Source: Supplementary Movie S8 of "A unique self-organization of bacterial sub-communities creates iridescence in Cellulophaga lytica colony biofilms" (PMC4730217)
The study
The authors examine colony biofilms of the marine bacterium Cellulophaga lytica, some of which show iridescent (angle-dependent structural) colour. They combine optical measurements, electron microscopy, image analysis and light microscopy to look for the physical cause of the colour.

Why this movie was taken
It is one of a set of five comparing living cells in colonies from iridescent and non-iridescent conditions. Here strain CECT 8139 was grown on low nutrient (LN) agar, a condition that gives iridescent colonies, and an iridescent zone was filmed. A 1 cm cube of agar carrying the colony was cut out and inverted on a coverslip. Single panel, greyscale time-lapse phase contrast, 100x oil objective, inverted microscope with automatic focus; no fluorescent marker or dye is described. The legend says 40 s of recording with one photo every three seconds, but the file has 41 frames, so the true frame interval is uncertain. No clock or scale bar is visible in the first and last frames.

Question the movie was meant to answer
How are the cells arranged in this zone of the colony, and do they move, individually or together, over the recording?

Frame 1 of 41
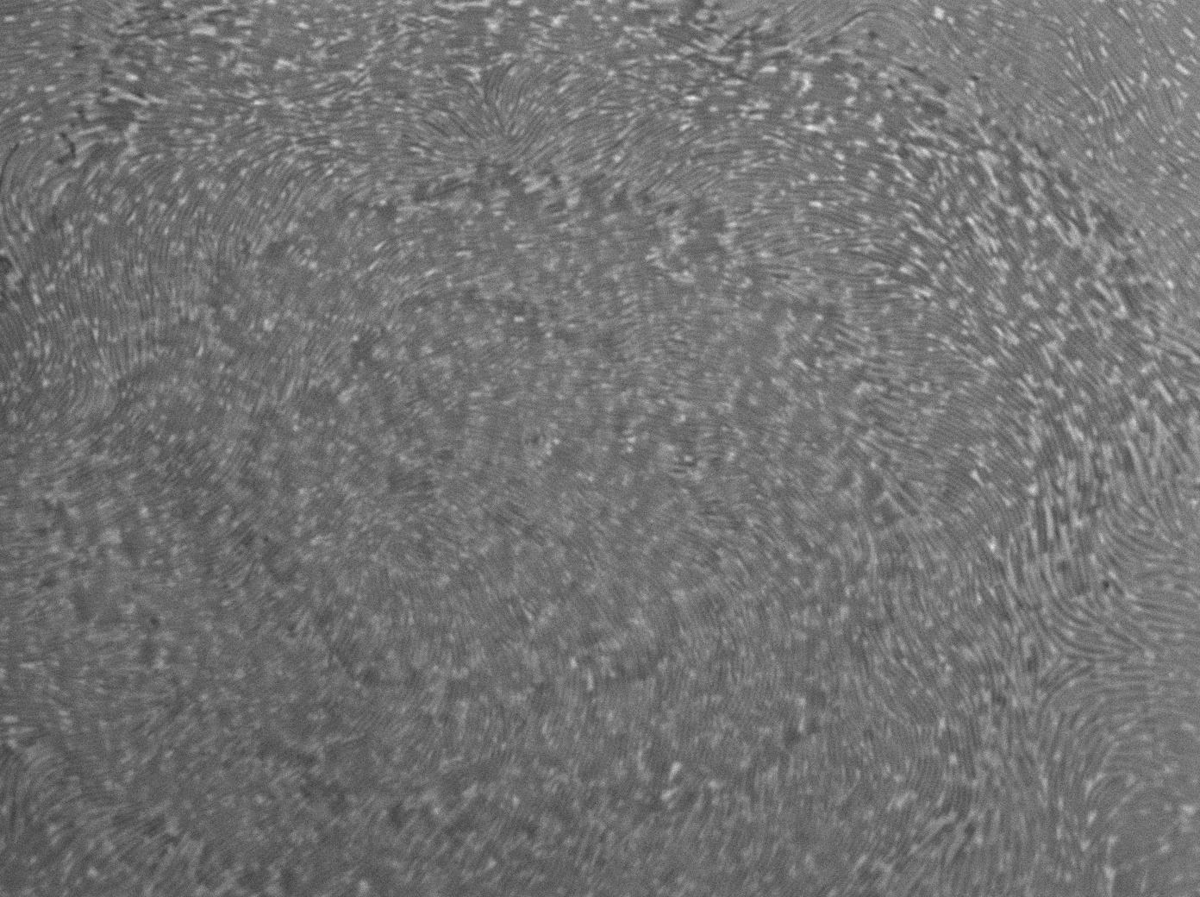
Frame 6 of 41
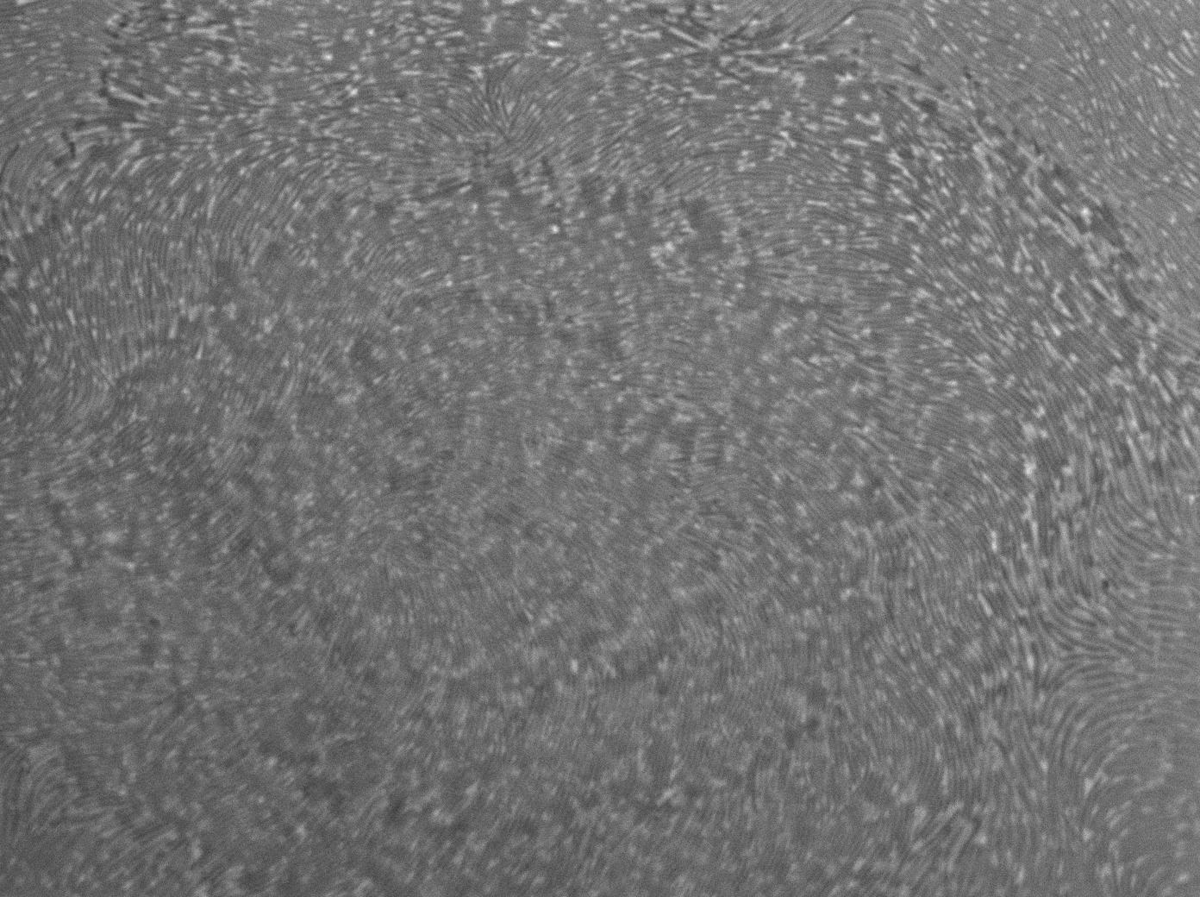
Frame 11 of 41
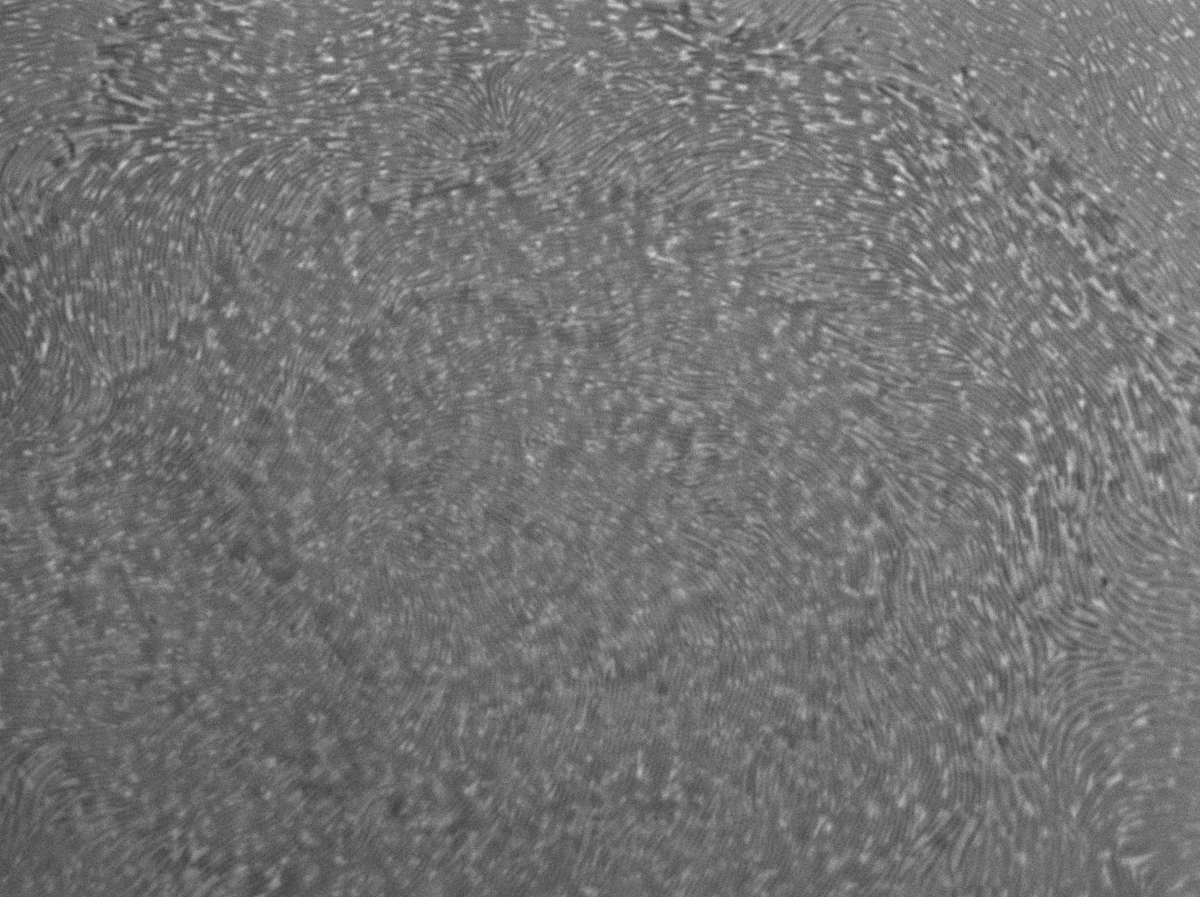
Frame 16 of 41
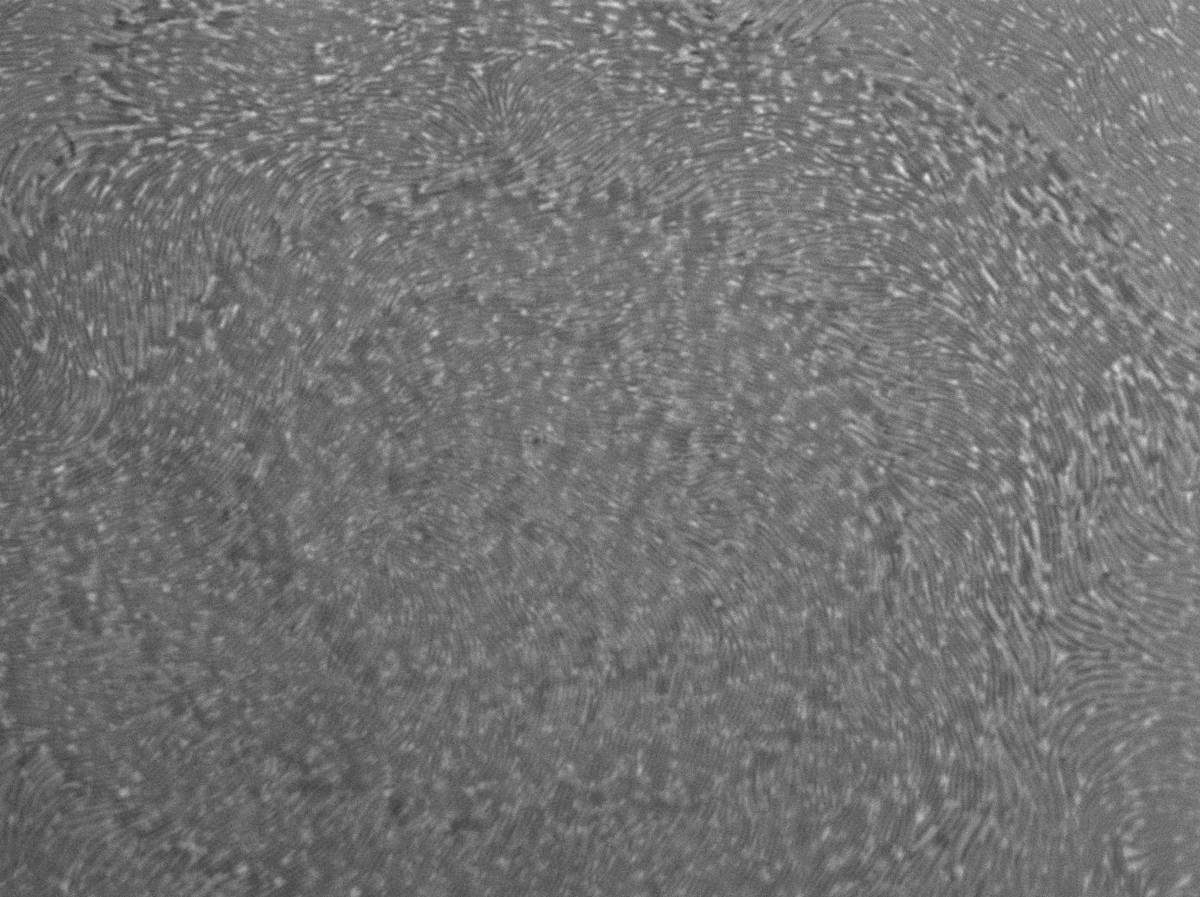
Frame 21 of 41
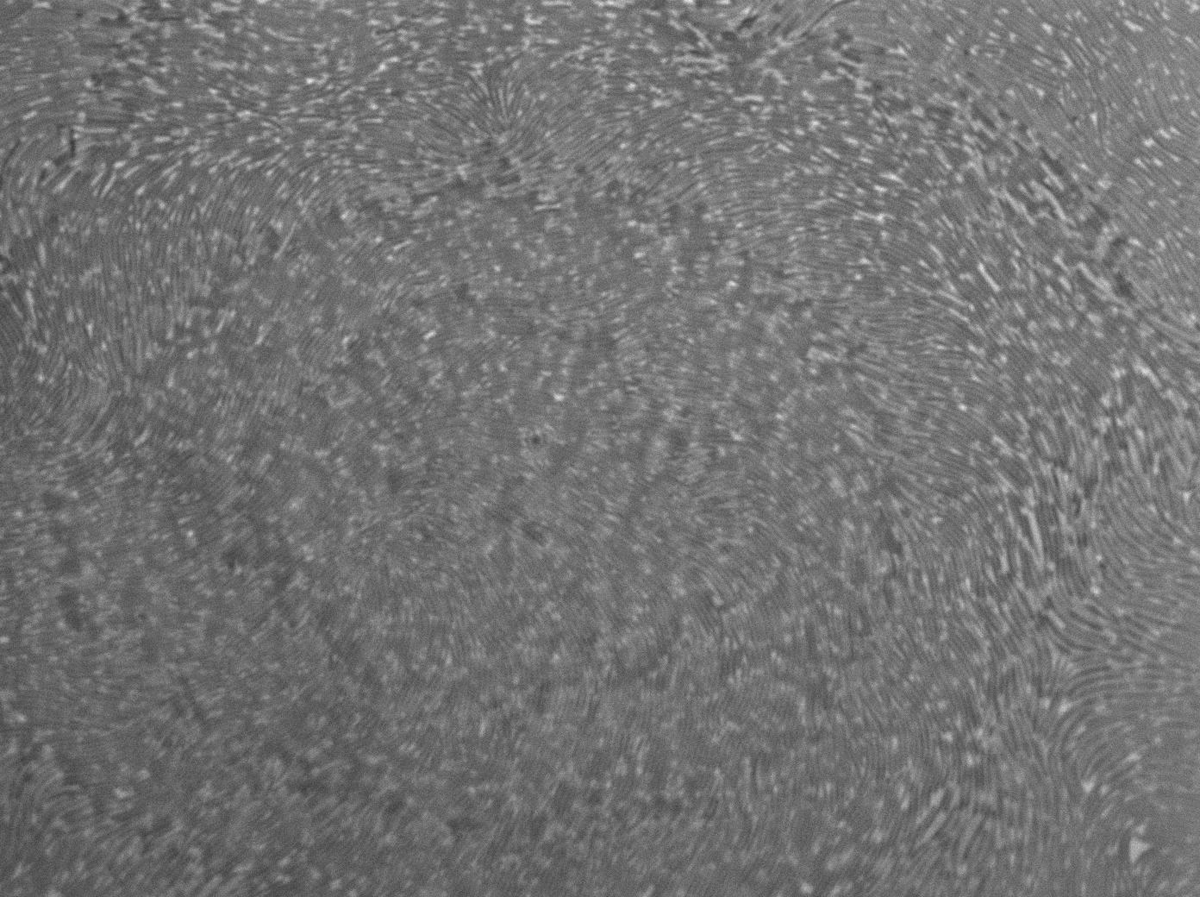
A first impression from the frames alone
The collective stream is far slower than free gliding, so crowding may throttle the motor and other slow drivers are not yet excluded. In the frames, moving flecks advance only about a tenth of a rod width per frame, or four to five rod widths overall. Flavobacteria gliding freely over a surface typically move on the order of a micrometre per second (established knowledge). If a rod is roughly half a micrometre wide (assumed, as there is no scale bar), this stream runs at hundredths of a micrometre per second, about one to two orders of magnitude slower. That could be a jammed, mutually braked gliding state. It also weakens the earlier note that growth is too slow. Growth strain summed over tens of micrometres of dense sheet, or relaxation of the cut and inverted agar block, could give similar speeds. Circulation around a still centre and counter-moving flecks still favour gliding, but speed alone does not.

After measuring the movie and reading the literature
Packed gliding bacteria creep slowly; cause untested
In this packed colony rod-shaped bacteria slip past one another at roughly a tenth to a hundredth of the speed published for a free gliding relative; what slows them was not tested, and a packed sheet of the same strain on richer medium seems to move faster.

The tests that would settle this claim could not be run: the files hold no motor inhibitor, gliding mutant or growth arrest, no free-cell speed for this strain, and no measure of density. What slows the cells is therefore untested. What is seen is a slow, structured movement in one colony zone.

The sheet has a nearly still centre and a stream up the right side, over the top and out to the left. Typical windows move 0.38 px per frame and the fastest tenth about 0.95. Tracked flecks (867) have a median of 0.73 and p90 of 1.9, a tenth to a third of a rod spacing. The first reader is right for typical flecks and too low for fast ones. On an inferred scale, flecks move 0.02-0.05 um/s at three seconds per frame or 0.06-0.14 um/s at one. Free Flavobacterium johnsoniae glides at 1.7 um/s: a gap of about 12- to 100-fold, across species and with uncertain timing.

Gliding is the likelier driver. In 62 of 349 moving neighbour pairs the two flecks travel in opposite directions, whereas points passively carried by the measured flow give at most 4. In 87% of 621 moving windows flow lies within 30 degrees of the rods. The same strain in a non-iridescent condition shows almost rigid drift. Several results temper this. In S6, also iridescent, only 4 of 70 pairs are opposed. Reversals (52 of 260 tracks) exceed the null, but noise alone can yield 26 of 516. Stacked layers could look like opposed neighbours. The divergence test fails to decide: its interval, -0.00010 to 0.00034 per frame, covers both zero and ordinary growth. Strong shear, not divergence, argues against growth as driver.

Crowding as the throttle is unproven and has one awkward comparison. In the second half of S7, on marine agar, 3 of 6 dark specks in a sheet that looks equally packed move about one rod spacing per frame; the other three move much less. Specks are not cells, none could be matched in S8 or S6, and medium, depth and timing differ. It suggests, without showing, that packing alone does not fix the speed.

The source paper reports gliding and collective motion only in iridescent conditions, without speeds; Figures 1 and 4 show no cell movement. The nearest paper, on the same strain, already noted reversals and reduced motility in central parts of the colony. Slow collectives of imperfectly aligned gliders are known in F. johnsoniae. What is left as new is a measured flow on low-nutrient agar and a count of opposed neighbours: a new case of a known kind, of low interest until timed and calibrated.

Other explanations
(1) Growth as main driver, ~4%: mean divergence 0.00010 per frame, 95% interval -0.00010 to 0.00034 (35 blocks), includes zero and also the 0.0001-0.0003 inferred for a 2 h doubling, so the divergence test the reader proposed does NOT exclude growth as background. What argues against it as driver is the curl spread of 0.007 per frame and opposed neighbours. (2) Relaxation, drift or capillary flow in the cut block, ~8%: steady speed, opposed neighbours and near-rigid S9 argue against; but S9 is another block and medium. (3) Slowness set by medium, energy, wetness or film depth, ~35%: S8 is LN and S7 MA, with all these confounded. (4) Flecks in different layers, or gaps between rod tips, rather than cells, ~15%: overlapping layers could make neighbours appear opposed; not separable here, though oppositely moving layers would still need active movement. (5) Timing: '40 s', '3 s' and 41 frames conflict; S6 42, S9 32 for 30 s, S10 40, S7 115 for 2 min all give about one frame per stated second, so speed is uncertain threefold.

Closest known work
Nearest: PMC3531331 (opened in passages): same strain, group and microscope, CYT agar. Legend of its Movie S1: reversals visible and 'Motility was reduced in the central parts of the colony'; gliding-defective mutant and non-iridescent conditions showed no gliding cells. Same: reduced motility inside the colony, reversals. Left as new: LN agar, numbers, a flow map and the opposed-neighbour count. PMC8481357 (opened): F. johnsoniae microcolonies move at 0.031 um/s against ~2 um/s for cells, modelled as imperfectly aligned cells; same logic, but spherical microcolonies. PMC8986121 (opened): free F. johnsoniae 1.7 um/s on glass, stopped by CCCP; other species, single cells. PMC12376047 (opened, speed terms only, no match). PMC7918930, PMC7807042: search listing only. Searches for flavobacterial vortices and density-dependent slowing found nothing closer.

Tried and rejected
Focus change, repeats, tracker cap and chance linking: rejected. Passive flow plus localisation noise as source of opposed pairs: rejected, 0-4 pairs; for reversals only partly rejected. Bulk aliasing: unlikely, correlation decays smoothly 0.89 at lag 1 to 0.43 at lag 8; rare very fast cells could be missed. Corner flow poorly constrained. S7 second half could not be correlated (0.29 at lag 1). Like-for-like specks in S8 and S6: none detected at the threshold used, so no matched comparison. S6 to S7 spacing ratio 1.74 against 1.72 expected for 2x binning supports relative scale only. S10 keeps a residual of ~0.1 px/frame with a focus or stage jump near frame 11, so it is a weaker control than S9.

